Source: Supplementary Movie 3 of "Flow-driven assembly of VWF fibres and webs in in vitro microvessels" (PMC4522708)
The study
The authors grow human umbilical vein endothelial cells as a lining inside channels moulded in collagen gel, stimulate them to secrete VWF, a large blood protein that can bind platelets, and test how vessel shape, flow and blood components act on it. ADAMTS13 is a plasma enzyme that cuts VWF.

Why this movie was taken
It is one of a set comparing untreated blood with blood in which ADAMTS13, platelet GPIbα (the VWF-binding receptor), or both are blocked. Here a PMA-stimulated grid network is perfused with reconstituted human whole blood containing A10, an antibody that inhibits ADAMTS13; GPIbα is not blocked. Magenta is an anti-CD41a antibody labelling platelets; VWF, endothelium and red cells are not labelled in this view. Single panel, live fluorescence. In the matching figure, flow runs from top left to bottom right. Applied wall shear stress was set at 10 to 30 dyn/cm². Recording was at 1 to 5 frames per second; no clock or scale bar is visible in the frames supplied.

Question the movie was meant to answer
When ADAMTS13 is inhibited, what do platelets do in the stimulated vessel network over time, and where?

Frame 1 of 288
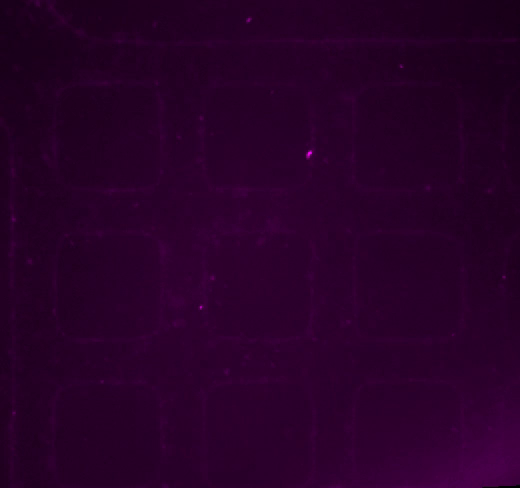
The endothelium here lines a grid of intersecting channels running around square collagen pillars. PMA is known to make endothelial cells empty their Weibel-Palade bodies, releasing ultra-large VWF that stays anchored to the surface. Flow pulls these multimers out and can bundle them into strands. Stretching exposes the A1 domain, which platelets grip through GPIbα, and also opens the A2 domain, where ADAMTS13 normally cuts and so limits strand length and the platelets held. A10 blocks that cut while GPIbα remains free, so the experiment asks how far platelets build up when tethered VWF cannot be trimmed, and whether they favour walls, corners or junctions.

At this point the network holds few, if any, bound platelets. CD41a signal is limited to scattered small spots in the channels and along the pillar walls, one larger spot on a pillar wall and a loose patch of weak signal around the central junctions. The larger spot could be a small aggregate, but another spot sits in the collagen outside the vessels, where no platelet should be, so some spots are probably debris or trapped antibody. No platelet strings or large aggregates span the lumens. VWF strands may already be present, since VWF is unlabelled and shows only where platelets decorate it. Faint wall outlines could be thinly bound platelets, nonspecific antibody or autofluorescence, and the diffuse haze lies over pillars as well as channels, so it cannot be read as adhesion. One frame cannot separate attached from passing platelets.

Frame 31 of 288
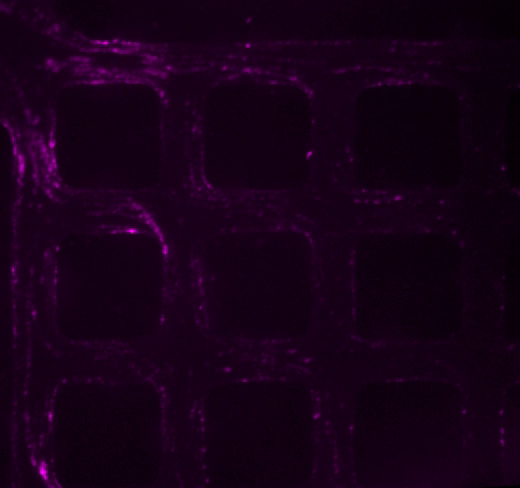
Platelets are now arresting in beaded rows along the flow, as expected if they decorate VWF strands that the endothelium released and flow pulled straight. Many early CD41a spots hold their positions while chains grow around them, so these platelets are attached rather than passing. Others slip before they hold. A spot caught at a corner of the next pillar along the inlet side creeps round that corner with the flow, then stops by frame 12 as a chain stretches out behind it. This becomes the curved bundle sweeping from the cross-channel onto the corner, so its strand is probably anchored upstream and draped there by the stream. Also at frame 12 a compact clump appears all at once in the outer channel beside the lowest pillar and stays, probably an aggregate formed elsewhere that lodged there. Capture starts slowly, then spreads quickly through the network.

Adhesion is heaviest where the inlet stream splits around the first pillar, and weakest in the channels nearest the outlet. This upstream bias probably reflects higher shear and first access to incoming platelets, with more VWF there another possibility. Parallel rows fit poorly with random patches of exposed collagen, but this view cannot tell strands hanging in the lumen from those on the floor or ceiling. With ADAMTS13 blocked, uncut VWF could favour this growth, but only the untreated comparison can show it.

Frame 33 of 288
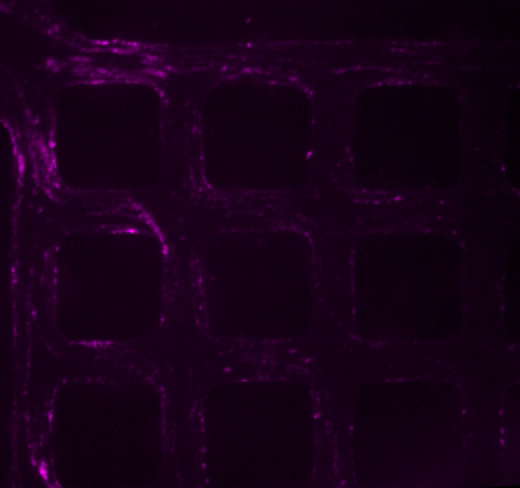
A cluster of platelets has appeared all at once on the far wall of the pillar that carries the curved bundle, where the next cross-channel runs past. Only a faint CD41a row lay there one frame earlier, and now a bright, beaded band extends along the wall. This is too abrupt for the gradual thickening seen elsewhere. More probably, a preformed platelet-VWF bundle came loose upstream and snagged on VWF already on this wall, or a decorated strand swung against it. I see no matching gap upstream, so its source is unknown. It could also be an aggregate caught in passing, and only its persistence would prove attachment.

The rest of the network is essentially unchanged. The curved bundle, its corner attachment and the dense rows around the first pillar keep their positions, so these platelets withstand the flow. Uncut VWF could help form such large bundles, but this interval cannot test ADAMTS13's part.

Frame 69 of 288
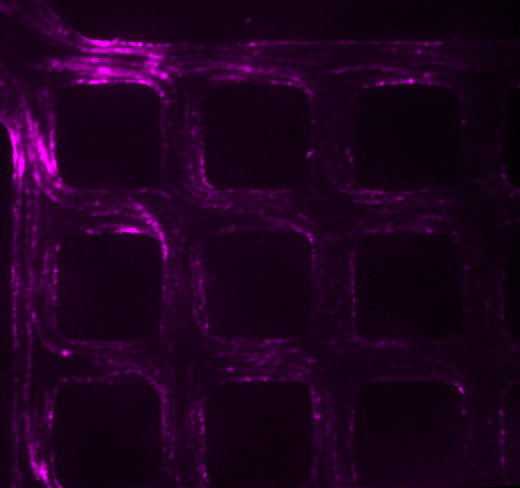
Platelets keep accumulating on strands already in place, and the rows now trace how blood turns through the grid. The beaded rows around the first pillar brighten steadily without moving, fusing into thick bundles, so recruitment still outpaces loss where blood enters. Finer CD41a rows fill in downstream.

At many junctions, rows hug the two corners where the streams bend, while the corners facing into and away from the diagonal flow stay comparatively bare. Shear is probably higher at the bends and lower at the bare corners, so flow likely lays out and stretches VWF along the bends, exposing A1 sites for GPIbα. A small cluster appears abruptly on one such bend, at a corner of the most downstream pillar, and remains, probably caught in transit.

The wall cluster from the last note was truly attached, but not for long. It kept its place at nearly constant brightness until frame 41, then vanished in two abrupt steps by frame 44, leaving a faint row. A bond or tether that held against flow and then failed explains this better than a passing clump or gradual shedding. A smaller spot that lodged at that pillar's upstream corner, ending a curved row, does persist, although it dims and creeps slightly.

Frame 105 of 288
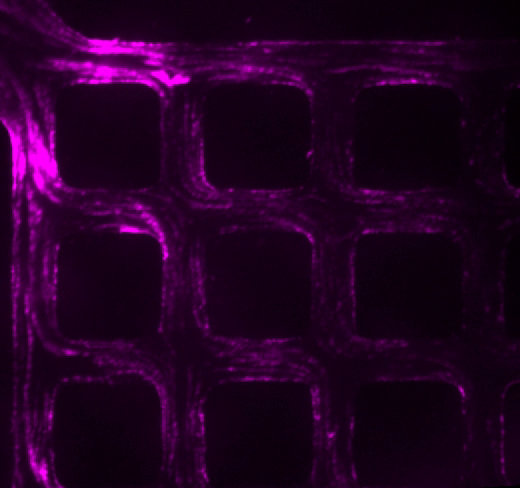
Platelet accumulation at the inlet split is passing from decorated strands to compact masses. In the channel down the first pillar's inlet side, separate CD41a rows broaden until they merge, probably as platelets bind one another as well as VWF, though signal near saturation hides further growth inside.

Along the pillar's other inlet-facing wall, a dense aggregate forms abruptly at frame 93, at the downstream end of the rows, and projects into the junction. In the same step a long, well-decorated row just upstream disappears, leaving a dark gap, and a short oblique cluster beside it is no longer distinct. The signal gained nearby about equals that lost, so the simplest reading is that a decorated strand lost its upstream hold and was swept into a clump where it remained tethered; capture of a clump from elsewhere is less likely. The aggregate then slides a little and bends without leaving, as expected if VWF tethers hold it while flow pulls.

Platelets accumulate downstream too. CD41a there rises by about two fifths, the same proportion as near the inlet, though from a much lower level. A small cluster also appears in a lower channel, apparently off the pillar walls, shifts slightly and stays. The shared pace suggests capture is proceeding throughout the network on existing strands, with the inlet ahead through first access to platelets, local shear or VWF supply.

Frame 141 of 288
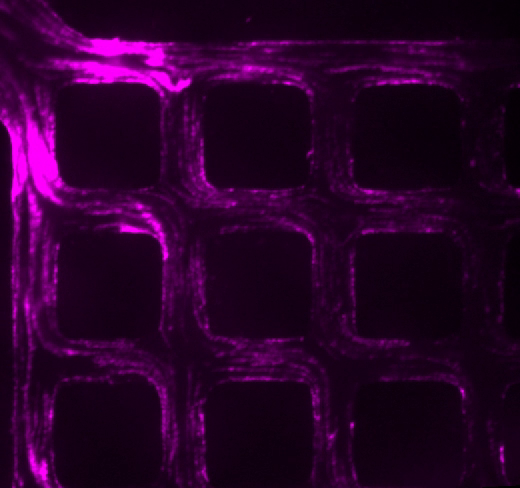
Platelets keep consolidating at the inlet split, probably as bound platelets recruit others and bridge neighbouring VWF strands. Down the first pillar's inlet side, CD41a rows widen into one broad mass beside another on the outer wall, leaving only a narrow darker gap. The outer-wall mass slips slightly downstream near frame 132 and holds again. Along the other inlet-facing wall, rows thicken and join the dense aggregate more continuously. The aggregate sags slightly into the junction and changes shape without leaving, so its attachment still resists the flow.

Farther downstream, platelets keep adding to the existing rows, by about a fifth overall, and the curved bundle holds its shape. One row also gathers up. On the inlet-facing side wall of a pillar in the last column, beads vanish from the upstream end between frames 103 and 113 while a compact cluster slides down the wall, brightens and stops. A decorated strand probably let go upstream and bunched against a hold farther along; this adds no new platelets by itself. A shorter row on the neighbouring pillar tightens into a spot in the same way. Dense upstream masses could be taking platelets or flow from the channels beyond, but capture continues there and this projected view cannot show whether any lumen is blocked. The persistence of strands fits blocked ADAMTS13 cutting without proving it.

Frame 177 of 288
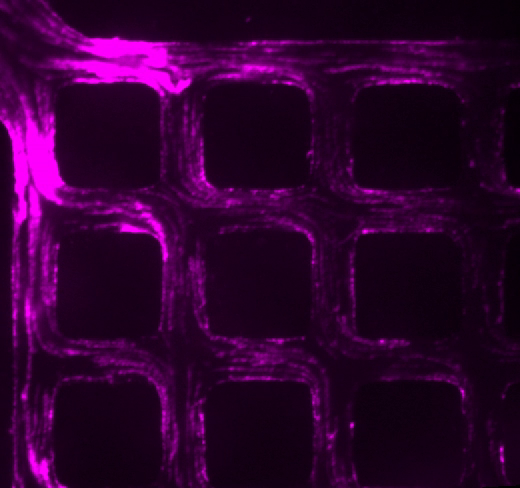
The platelet masses at the inlet split keep consolidating, and one now seems to be yielding to the flow. Along the outer wall opposite the first pillar, the CD41a mass held its downstream end until frame 172, then moved in steps along the channel by frame 175. The strip of wall it had covered lost signal as its new, ragged end gained it, so drag probably stretched it or made it slip along its VWF tethers, with little need for a passing clump. Its upstream part stays put, so it has not broken away.

Along the pillar's other inlet-facing wall, signal fills much of the darker gap between the two dense bands, gradually and then faster toward the end. Platelets may be bridging neighbouring VWF bundles, or loose material may be collecting in a sheltered space. The folded aggregate at the junction stays anchored.

Downstream rows brighten by about a seventh and the curved bundle keeps its shape. In the outer channel a small spot is caught at frame 154, lingers, then jumps downstream at frame 159 and stays at its new site, as expected if one hold failed and another strand caught it. The inlet remains far ahead, but recruitment continues throughout, and the finer strands mostly neither lengthen visibly nor clear, as might be expected if VWF is not being cut.

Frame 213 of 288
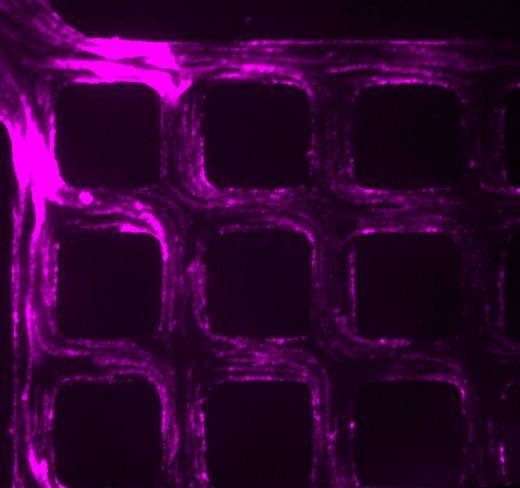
The platelet masses at the inlet are now shedding and relocating material, showing that drag can outmatch some attachments even where VWF cutting is blocked. At frame 185 the ragged end of the outer-wall mass gives way to thin rows. The neighbouring strand at the junction thickens, and a row farther down the same channel brightens in the same step, but these nearby gains are much smaller than the loss, so most of the tail probably washed downstream and part was caught again.

Moments later the upstream shoulder of the mass beside the first pillar clears, opening a wedge along the pillar wall. At frame 188 a compact cluster appears just around that pillar's corner in the cross-channel, slides a short way, rounds up and then stays, so it is attached. That shoulder is a likelier source than the outer-wall tail, because its stream leads into this branch, but the path was not captured.

On the other branch, the gap that had been filling partly empties by frame 189 while signal moves toward the junction, so its filling was not yet a firm bridge; it then refills slowly. The folded aggregate fills in and pushes slightly farther while staying anchored. The remaining masses knit across the gap beside the pillar, probably through platelet-platelet bonds and VWF bridges. Rows downstream gain about a tenth, so remodelling is concentrated at the inlet but capture is not; blockage cannot be judged in this projected view.

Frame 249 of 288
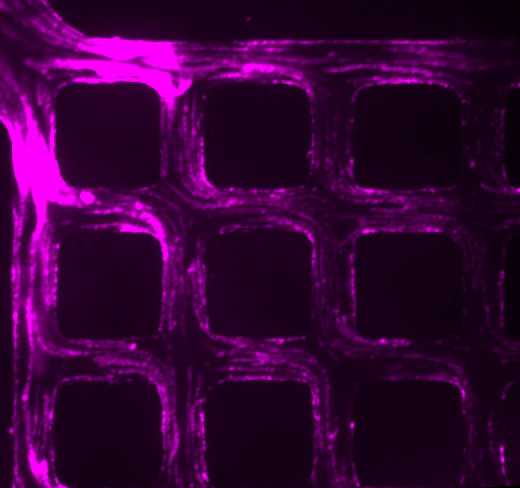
Platelets are now mostly consolidating within existing masses, and the abrupt rearrangements at the inlet have subsided. The outer-wall and pillar-side masses knit together further, and their downstream foot spreads gradually around the first pillar's corner toward the round cluster in the cross-channel. That cluster stays put, so it is firmly held. The spreading foot probably reflects new platelets binding along VWF strands that bend into this branch, though slow creep under drag could add to it.

On the other branch, the aggregate at the junction stays anchored while its projecting edge opens into a small hook and its base reaches slightly into the side channel. Flow is probably bending a compliant platelet-VWF bundle without breaking its attachment.

Downstream, one strand lets go. At frame 217 a row lining the outer-channel corner of the pillar below disappears, and in the same step a bright patch forms at the far end of that pillar's outlet-facing wall, then tightens into a spot that persists. The strand was probably carried round the corner and bunched against a hold farther along, so this spot is more likely moved platelets than new capture. Other rows keep their places and brighten by about an eighth, so recruitment is slower than at first but has not reached a steady state; their persistence is consistent with uncut VWF.

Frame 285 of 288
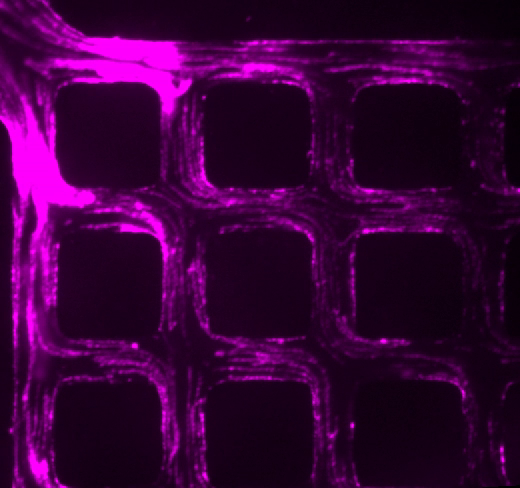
The platelet mass beside the inlet is now growing along the cross-channel until it joins the round cluster, closing the dark gap gradually. The cluster stays in place while they meet, so it was not pulled back. The foot advanced to meet it, most likely as incoming platelets bound VWF strands linking the two and then one another; some creep of the mass under drag remains possible. On the other branch, the hooked aggregate keeps its shape and anchorage while its base thickens and extends a little farther into the side channel, again along the direction of flow.

Downstream, beaded rows and the curved bundle persist and still brighten slightly, by about 7%. A small spot arrives beside the curved bundle's corner at the start and stays. Near the end a brighter cluster appears on the inlet-facing wall of the last pillar in the middle row, too recently to show whether it is held. The network therefore has two populations: compact masses where blood first divides, and finer decorated strands following the streams beyond. No wholesale clearing of strands is visible, as expected if blocked ADAMTS13 leaves VWF uncut, but how much of this depends on the inhibitor needs the untreated comparison. CD41a alone cannot show whether fibrin or red cells also stabilise the masses.

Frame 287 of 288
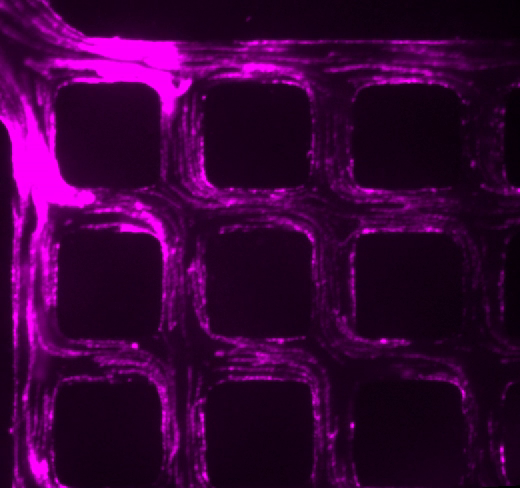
The platelet network almost entirely holds steady over this last, very short interval, apart from one loss. The cluster that had just appeared on the inlet-facing wall of the last pillar in the middle row is gone. No comparable gain appears elsewhere in the view, so it probably broke free and left or dispersed; it had been caught only briefly, if at all. Not every clump that meets decorated wall is therefore kept, even with ADAMTS13 blocked.

The masses at the inlet split, the hooked aggregate at the junction and the round cluster now joined to its neighbour keep their outlines. Even the fine CD41a rows in the farther channels keep nearly the same beads in the same places, so most of the platelets seen here are held against the flow rather than passing through, most likely by GPIbα on stretched VWF, with platelet-platelet bonds adding support in the dense masses.

This stillness does not show that accumulation has stopped: the interval holds only one new recorded image, growth had already become gradual, and near-saturated signal would hide platelets added inside the masses. It also says little about ADAMTS13, since even active enzyme might cut few strands in so brief a time.

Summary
PMA-stimulated endothelium is known to release VWF that flow pulls into strands. Stretched VWF exposes binding sites for platelet GPIbα, and A10 blocks ADAMTS13 from cutting it. Times are frame numbers. Over a third of the 288 frames repeat the one before, leaving about 181 distinct images: roughly 0.6 to 3 minutes at 1 to 5 frames per second, if none were omitted.

CD41a marked few platelets at frame 1. By frame 31 platelets had arrested in beaded, flow-aligned rows, probably on unlabelled VWF strands. By frame 69 rows followed the bends through much of the grid and were thickest where blood divides around the first pillar. At frame 93 a decorated row collapsed into an aggregate at the next junction, and inlet rows merged into dense masses. From frame 172 the outer-wall mass slipped, losing its tail at 185; at 188 a round cluster lodged nearby as the pillar-side mass lost its shoulder. By frame 285 the mass had joined that cluster. Downstream rows kept their places but brightened about 2.5-fold after frame 69, more slowly with time.

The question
With ADAMTS13 inhibited, platelets accumulate throughout and largely remain. They form beaded rows along the flow, hugging pillar walls and the corners where streams bend (frames 31 to 69), then compact masses at the inlet split (frames 93 to 285). Attachment is firm but not absolute: a wall cluster held from frame 33 to 41 and then left, a bend row let go at 217, and a brief cluster was gone at 287.

The movie shows when and where platelets accumulate clearly, within this projected view. The companion movies help with why. In untreated blood, bright platelet signal covered about 3% of the view near frame 250, against about 18% here, and sudden losses outnumbered sudden gains, whereas gains prevailed here. Many untreated rows also survived, so persistence alone is not a mark of A10. With GPIbα blocked, with or without A10, almost no bright signal formed, which supports capture through GPIbα. These are single movies of different networks, and display settings may differ. Near-saturated signal hides late growth, and neither lumen blockage nor flow can be judged.

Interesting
1. Platelets favour the two stream-bending corners of many junctions and leave the corners facing into and away from the diagonal flow comparatively bare (frames 69 to 287). Local shear or stretching may position VWF strands. The pattern is clear, the cause uncertain. Label VWF, map flow with tracer beads, then reverse the flow direction.

2. Decorated rows sometimes let go and reappear as compact clumps farther along (frames 93, 103 to 113 and 217), probably because one hold fails while another keeps them. Some apparent capture is therefore relocation. I am fairly sure of the paired loss and gain, but not which bonds fail, nor whether the round cluster came from the mass beside it. Faster, three-dimensional imaging with labelled VWF and fibrin, with and without an integrin αIIbβ3 blocker, would help.

3. A compact clump appears in one step at frame 12 beside the lowest outer-channel pillar, far from the inlet split, then grows in place to frame 287. An aggregate that arrived ready-made may have seeded growth there, with local VWF holding it. It is one example. Staining VWF before perfusion and repeating across networks would separate chance arrival from local endothelium and geometry.

